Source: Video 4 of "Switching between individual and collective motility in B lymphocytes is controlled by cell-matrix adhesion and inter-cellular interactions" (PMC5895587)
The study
The authors film human B lymphocytes, mainly the EBV-transformed JY B cell line, on flat surfaces coated with collagen IV or fibronectin, and ask how contact with the matrix and with other cells relates to how they move and group.

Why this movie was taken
It shows living JY cells seeded at high density so that they meet one another. No drug treatment is indicated. All cells are meant to express LifeAct-GFP, a label for actin filaments. Four panels: brightfield (top left); LifeAct widefield, green, actin throughout the cell body (top right); LifeAct TIRF, purple/magenta, actin close to the surface the cell sits on (bottom left); green and magenta overlaid (bottom right). The opening card reads collagen IV, recording length 20 min. The text cites this video for both coatings, so a fibronectin part may follow; the coating in the last frame is uncertain. The methods give 10 s between images for live videos. Scale bar 10 µm. No clock is printed.

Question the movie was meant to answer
How do cells behave when they meet neighbours on a given coating, and where is actin at the surface and elsewhere in the cell meanwhile?

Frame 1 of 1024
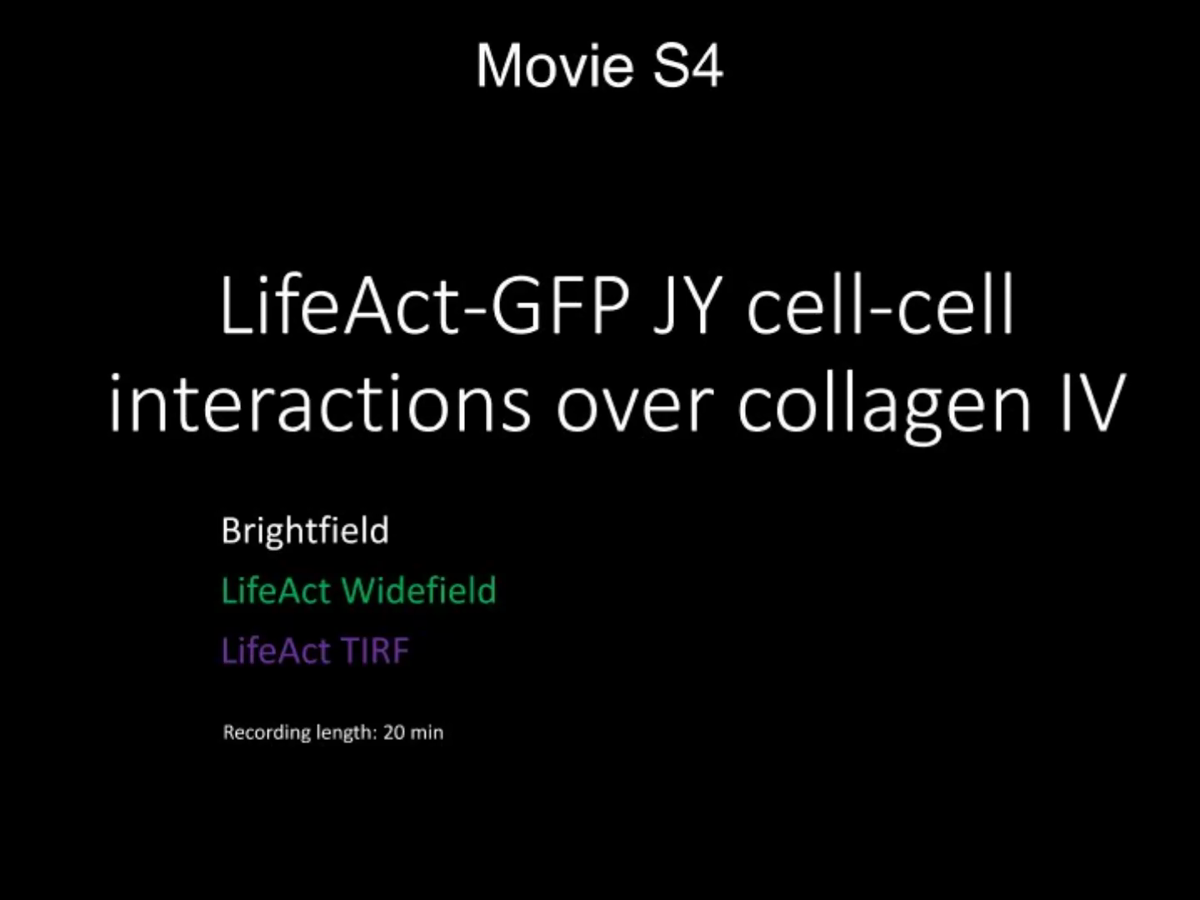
JY cells are human B lymphocytes immortalised by Epstein-Barr virus. In other work, such cells crawl like amoebae: branched actin polymerises under the membrane at the front and pushes out a protrusion, while actomyosin contraction pulls in the rear, often drawn out as a uropod. Integrins can link this actin to the coating; collagen IV, a basement-membrane protein, is classically bound by α1β1 and α2β1, though how strongly JY cells engage it here is an open question. EBV-transformed B cells also tend to clump, largely because the integrin LFA-1 on one cell binds ICAM-1 on its neighbour. A crowded cell therefore has two surfaces on which to spend its actin and adhesion: the matrix below and the cell beside it.

The experiment tests how that balance plays out when cells meet. LifeAct-GFP binds actin filaments, so the widefield signal reports actin through the whole cell body, while TIRF reports only filaments within roughly 100–200 nm of the coating; a strong widefield signal with little TIRF signal would place actin away from the substrate.

No cell is visible yet: the opening card only names collagen IV and a 20-minute recording, so the cells' starting shape, adhesion and grouping remain unknown.

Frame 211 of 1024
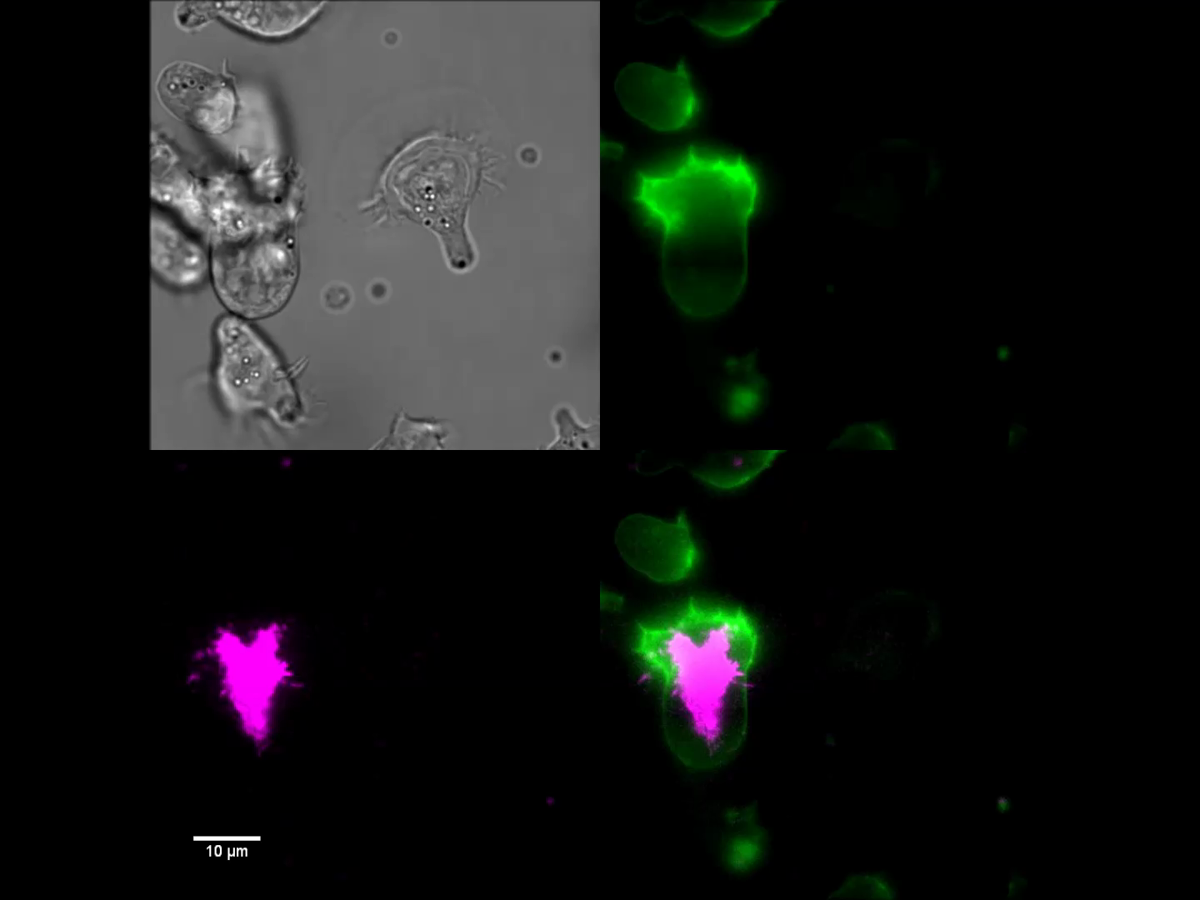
The JY cells on collagen IV are already polarised, and several have gathered into a cluster. One isolated cell has the amoeboid form: a broad, thin front, fine membrane spikes along its flanks and a narrow uropod-like tail. Its LifeAct signal is very weak, so its lack of TIRF signal says little about adhesion.

In the clustered cell with the strongest label, actin is concentrated in a ruffled, spiky cap on the side facing its neighbours, while the rounded opposite end has only a thin cortex. TIRF actin forms a notched, tapering footprint beneath the middle. Much of the cap's outer rim lies beyond it, so that actin is probably raised off the collagen, probing or gripping adjacent cells. Overlapping bodies make the contacts hard to assign, and the saturated TIRF signal hides structure within the footprint.

A nearby labelled cell has an actin-rich edge but no obvious TIRF footprint, suggesting looser matrix contact. Movement cannot yet be judged.

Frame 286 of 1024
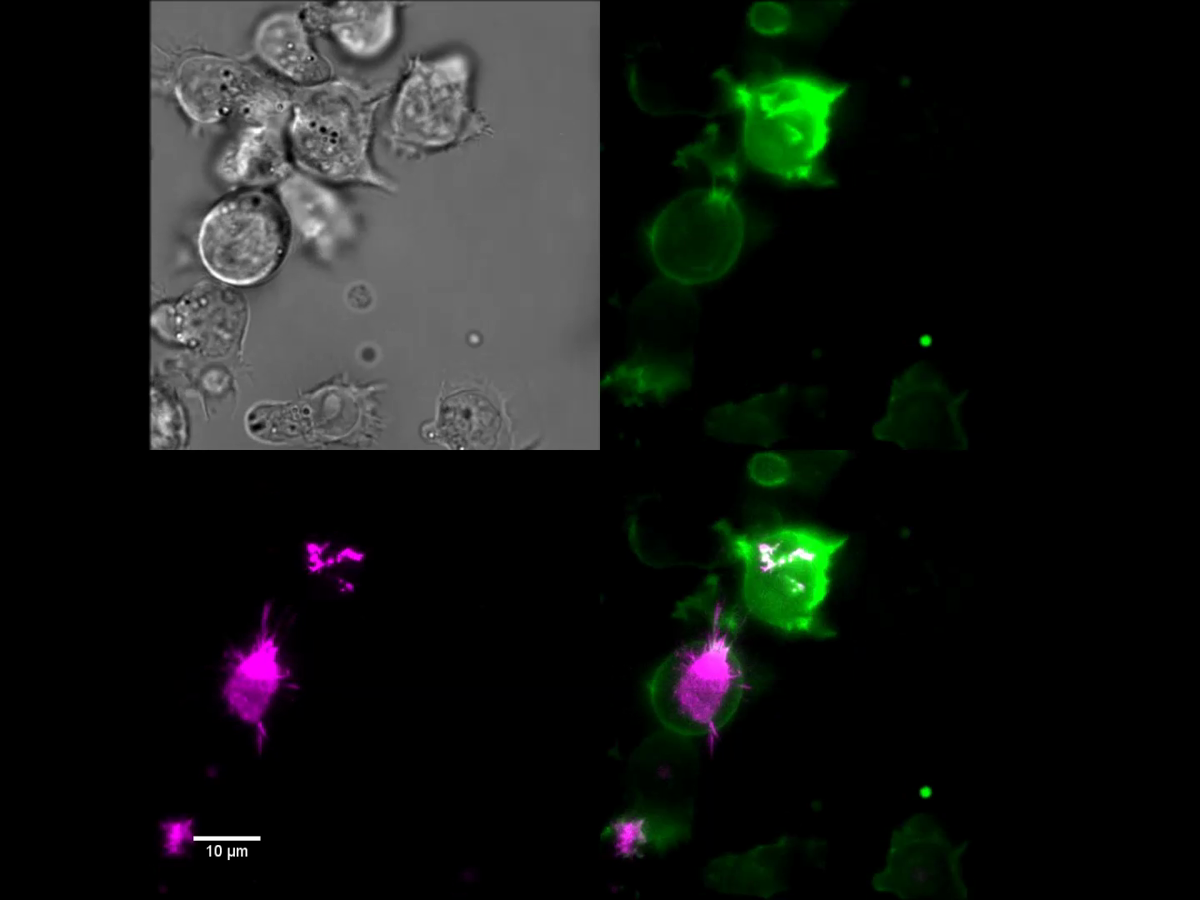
The strongly labelled JY cell stays anchored while two fronts collapse in turn. Its actin cap first narrows into a protrusion that touches down, leaving TIRF actin near its tip, so the cap was not permanently raised. As that front shrinks to an actin-rich point against its neighbours, a second, spiky front with its own TIRF arm grows from one flank, then also withdraws, and the body rounds up with a thin cortex. A smaller TIRF footprint, about 80 µm² instead of about 130, persists under nearly the same spot, brightest toward the cluster, with thin spikes that are probably filopodia or retraction fibres. Contact with neighbours may be suppressing the fronts, though spontaneous loss of polarity is also possible.

The isolated, weakly labelled cell turns back: it extends a new front toward the cluster, trails its tail behind and ends beside the group. Another cell drops from the raised part of the cluster onto the collagen, loops back and rejoins within about two minutes. Attraction or chance could explain both.

A second bright cell, blurred and apparently raised earlier, now shows actin-rich corners but only scattered TIRF patches. Its actin is mostly away from the collagen, with limited, uneven contact.

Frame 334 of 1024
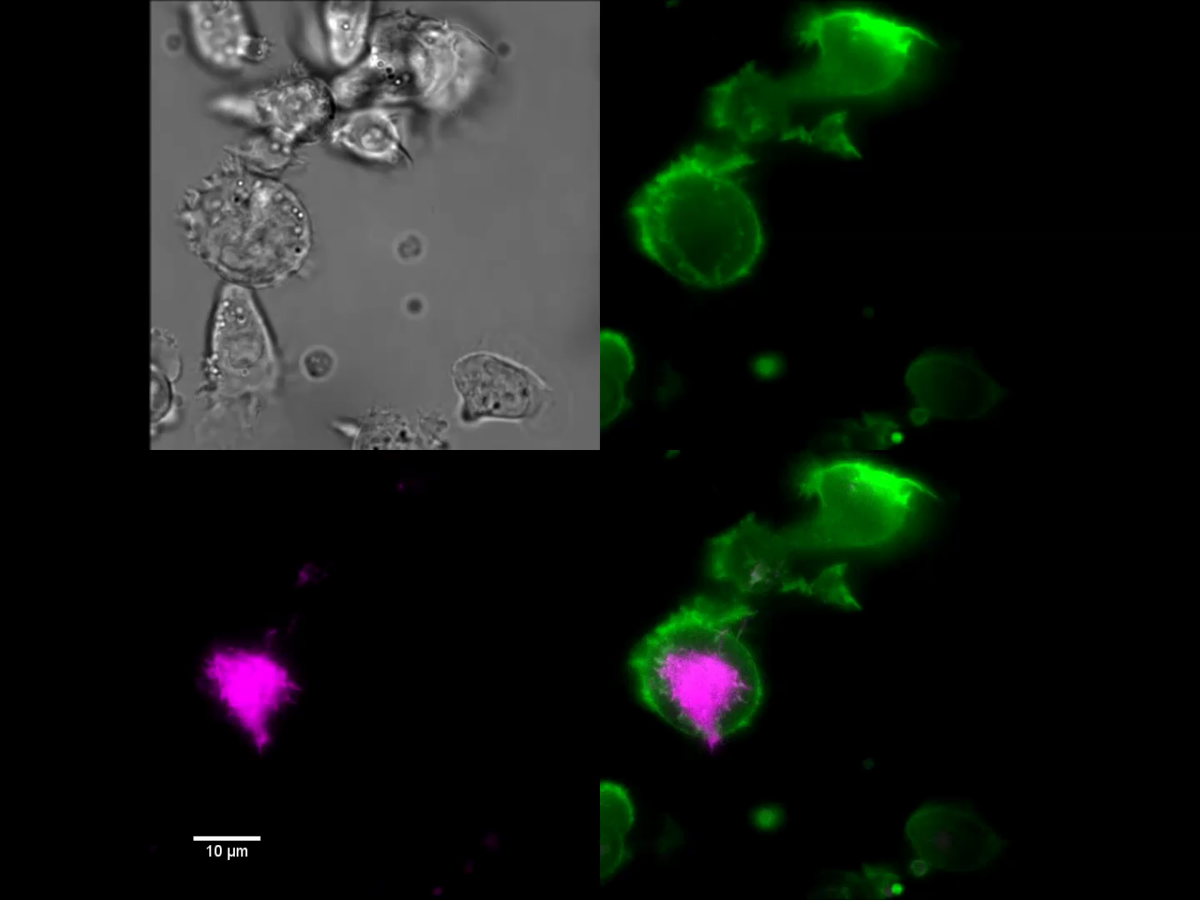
The anchored JY cell regains a spread form, so its earlier rounding was reversible. For most of the interval it stays round, with a thin cortex and an almost unmoved TIRF footprint. Then a neighbour's actin-rich end reaches it, and soon afterwards it widens, builds a ruffled rim mainly on one flank and enlarges its TIRF footprint. Contact may have restarted actin assembly, though a spontaneous cycle would look similar; either way, contact does not simply suppress protrusion. Most of the new rim lies outside the footprint, so it is probably not yet pressed to the collagen.

The second bright cell does the opposite. Its scattered TIRF patches condense into one spot and almost vanish as it moves off behind a spiky actin front, its rear stretched toward a neighbour. Strong widefield actin rules out weak label, so it probably moves loosely attached, perhaps over other cells.

Below the anchored cell, a weakly labelled cell extends a spiky front away while its narrow end still touches it, suggesting a rear tether. The cluster rearranges without dispersing.

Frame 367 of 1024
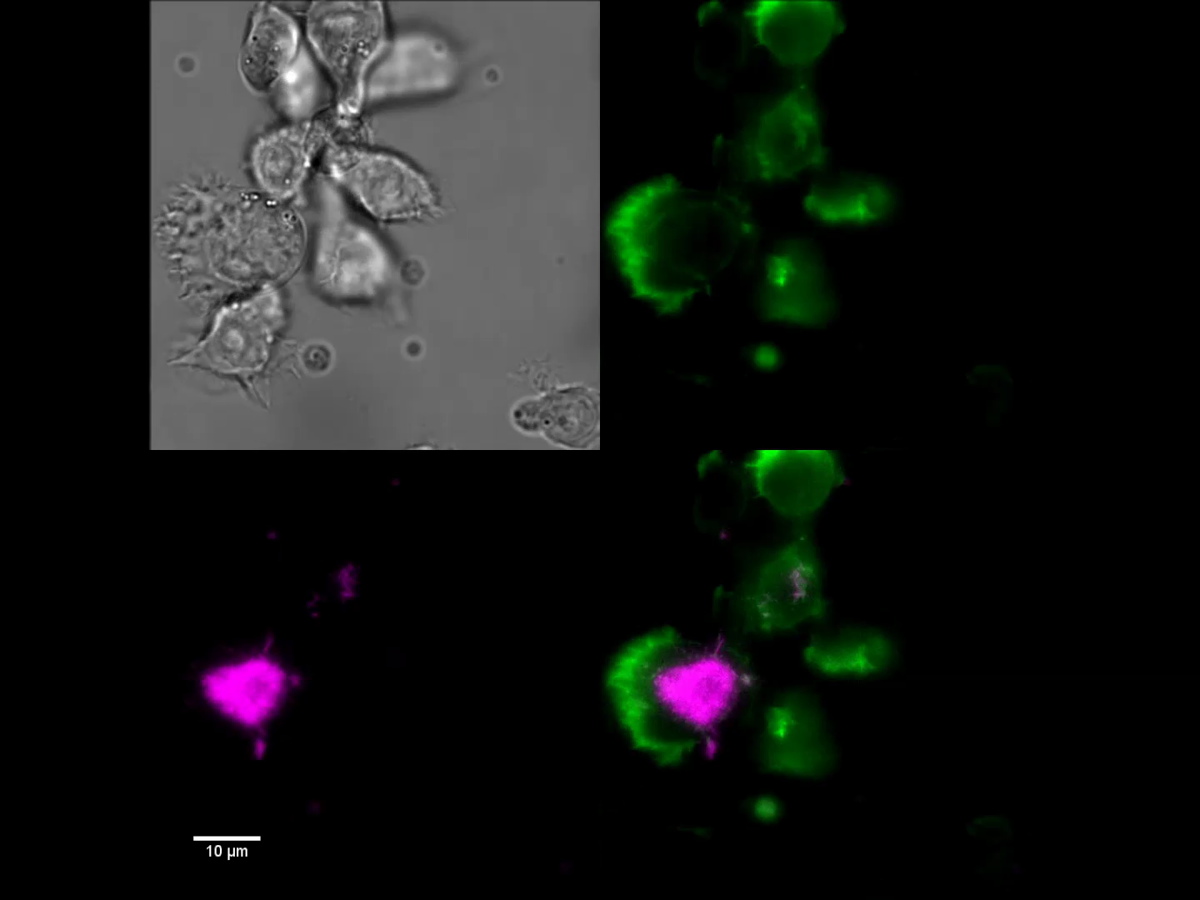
The JY cluster seems to be held together by its rears while its fronts keep exploring. Several cells taper into a shared hub, where a small round cell sits, and point their broad ends outward, like a rosette. The second bright cell seems to swing around this hub rather than leave, and another cell, blurred and so probably raised, reaches out from it. In other work, T-cell uropods are rich in adhesion molecules such as ICAM-1 (PMC2276041), and LFA-1–ICAM-1 binding maintains the clumping of EBV-transformed B cells (PMC5705804), so it could make this tether, though neither is labelled here. The sparse TIRF actin at the hub lies beneath the small central cell; the converging rears show almost none, although several cells are weakly labelled. Cell–cell adhesion therefore probably outweighs their grip on collagen.

The anchored cell first extends its footprint briefly toward its neighbours and the cell below, then pulls those extensions back, leaving small separate patches. Its actin gathers into a ruffled crescent facing free space, mostly outside the footprint, while the side facing its neighbours becomes smooth. This reverses its earlier polarity, but the compact footprint hardly moves, so the new front produces little travel.

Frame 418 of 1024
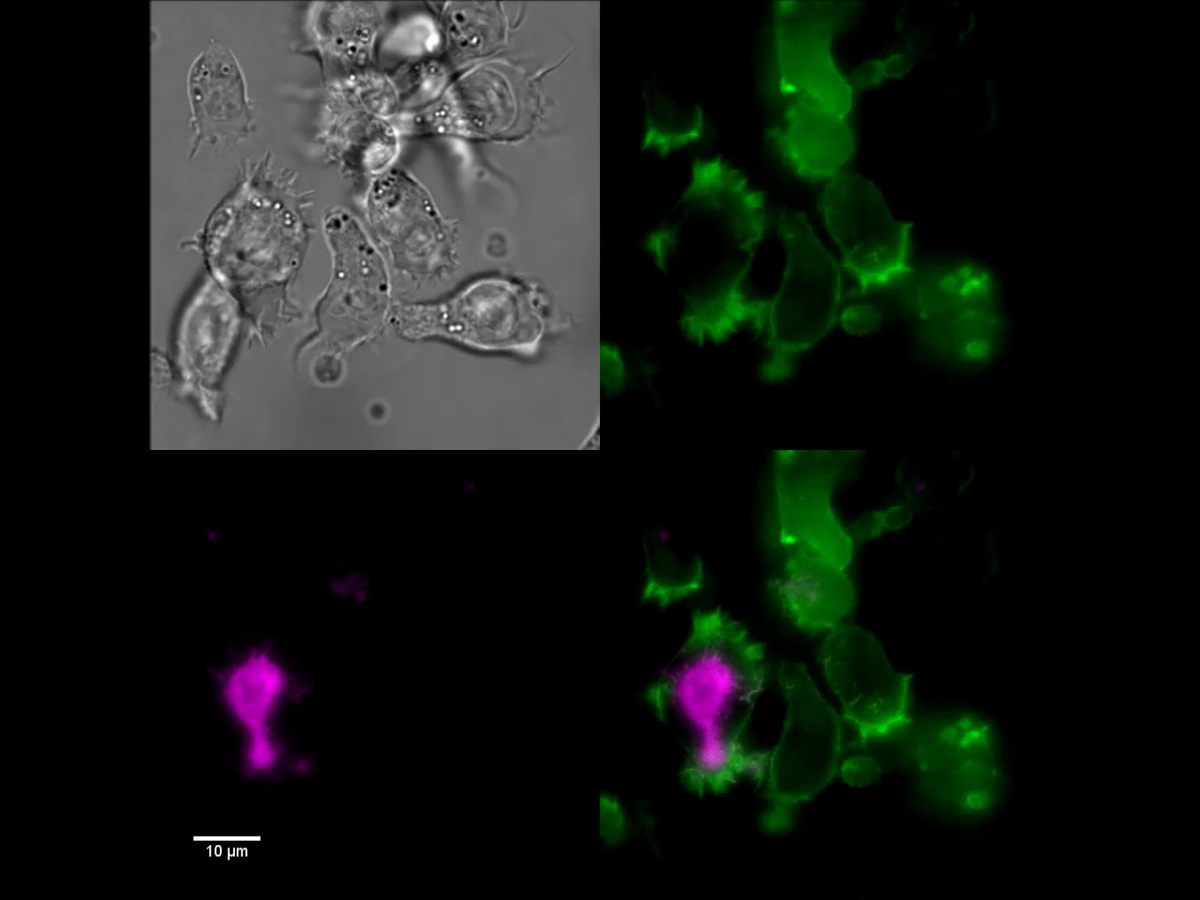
The anchored JY cell turns one broad front into two opposed ones. Its free-facing actin crescent shrinks to a small flank remnant, while the patch on the side of the cell below enlarges and joins the main TIRF footprint through a neck. Only then does widefield actin build at both ends. The lower front puts actin against the collagen, unlike the earlier crescent; the upper rim remains largely outside the footprint. With the main contact almost fixed, opposing fronts probably stretch the cell rather than carry it away.

The hub tether proves releasable, correcting the suggestion that it holds the cluster stable. A strongly labelled cell settles into focus behind an actin-rich front, then frees its stalk and moves off with a trailing tail and almost no TIRF actin. A tailed cell later touches the group again, but its identity is uncertain. Another cell emerges beneath the hub with a TIRF spot, spreads, then elongates as the spot fades. Matrix contact may help it push out briefly, but persistent TIRF-visible actin is evidently not required for movement.

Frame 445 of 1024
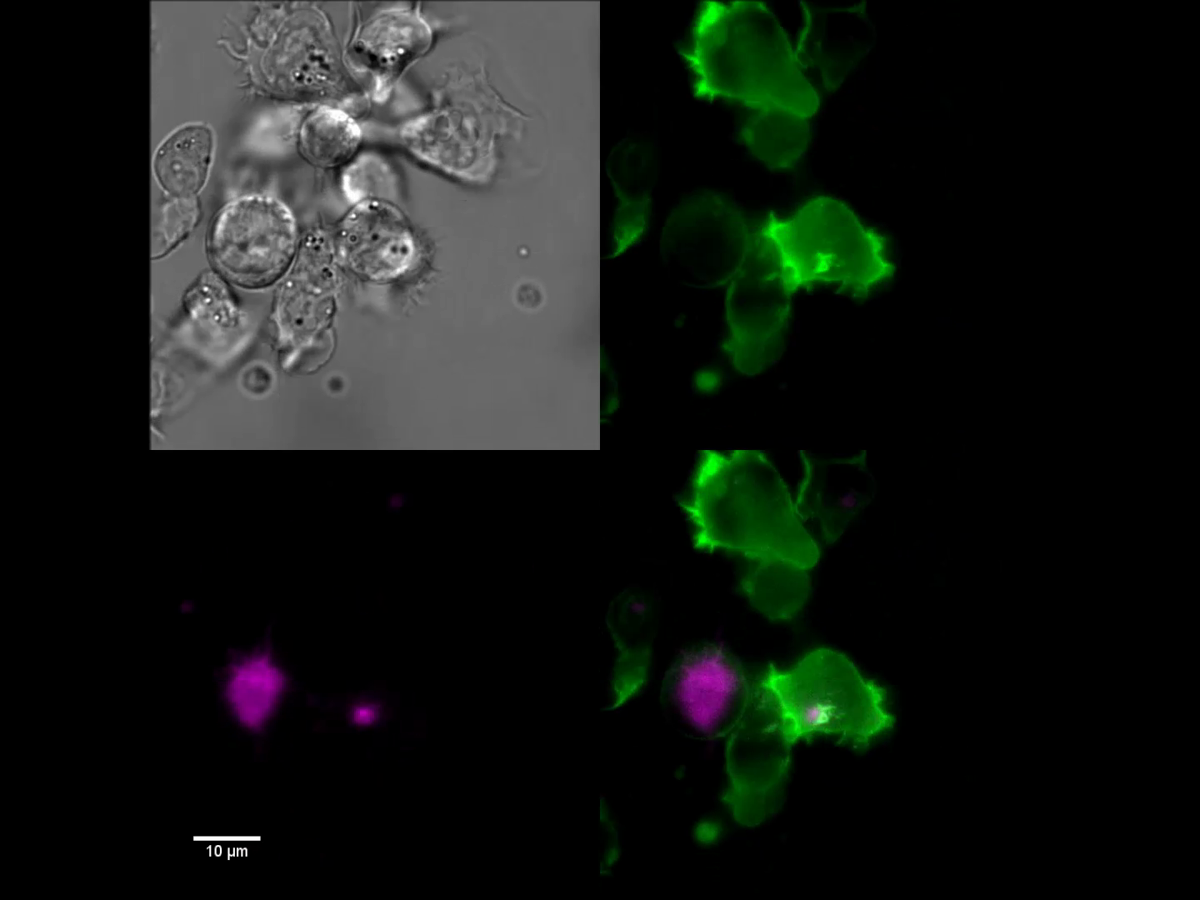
The anchored JY cell resolves its tug-of-war by abandoning both fronts. It withdraws the lower TIRF lobe first, then loses the upper ruffles, and ends round with a thin, faint cortex. Branched actin assembly has probably subsided while cortical tension rounds the body. Its footprint stays centred in nearly the same place but shrinks by about half and dims, suggesting fewer filaments near the collagen, though bleaching could contribute. Anchorage therefore outlasts polarity, as in its earlier rounding.

The tailed cell that touched the group now stays with it. It draws in its tail, settles into focus beside the anchored cell as a compact, smooth, strongly labelled body, then builds spiky actin corners on opposite sides, one reaching toward its neighbours. A bright TIRF spot follows beneath an internal actin patch, so this cell spreads before forming appreciable actin-rich contact with the matrix.

At the hub, one cell rounds and loses its patchy TIRF actin, while the large labelled cell above pushes a ruffled front outward, touches down in one fleeting TIRF spot and keeps its tapered rear against the hub. Releasable tethers thus coexist with persistent ones.

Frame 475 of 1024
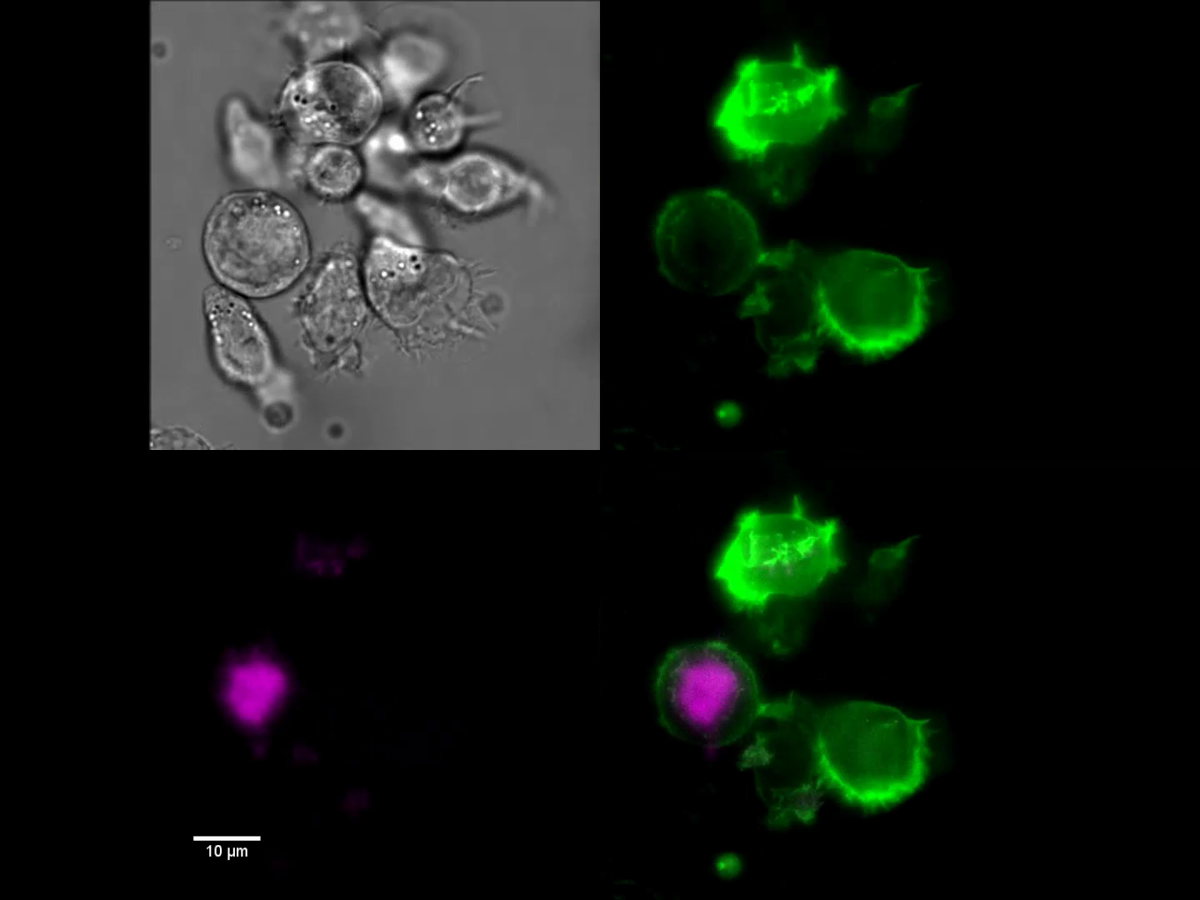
The JY cluster keeps its rosette and gains a cell while its members cycle matrix contact on their own schedules. A tailed cell arrives from outside with its tail pointing at the group and settles with that tail against the large labelled cell, so the rear, not the front, probably makes the attachment.

The cell beside the anchored one extends its single TIRF spot into strands and patches toward free space, then draws them back into one central spot that soon disappears. As this contact is lost, its opposing actin corners become one ruffled outward crescent, with a smooth side and narrow stalk toward the hub. Lost grip may have let one front win, but the order cannot prove cause.

The large labelled cell above probably reverses polarity: its outward front withdraws, it rounds up, and actin builds on the hub-facing side. Branched internal actin and faint TIRF patches follow, repeating the spread-then-touch sequence.

The anchored cell widens while still round, and late in the interval its cortical actin and TIRF footprint brighten. This recovery makes bleaching a poor sole explanation for the earlier dimming. The hub shifts several micrometres while this footprint barely moves, so the group is not rigidly anchored through that cell.

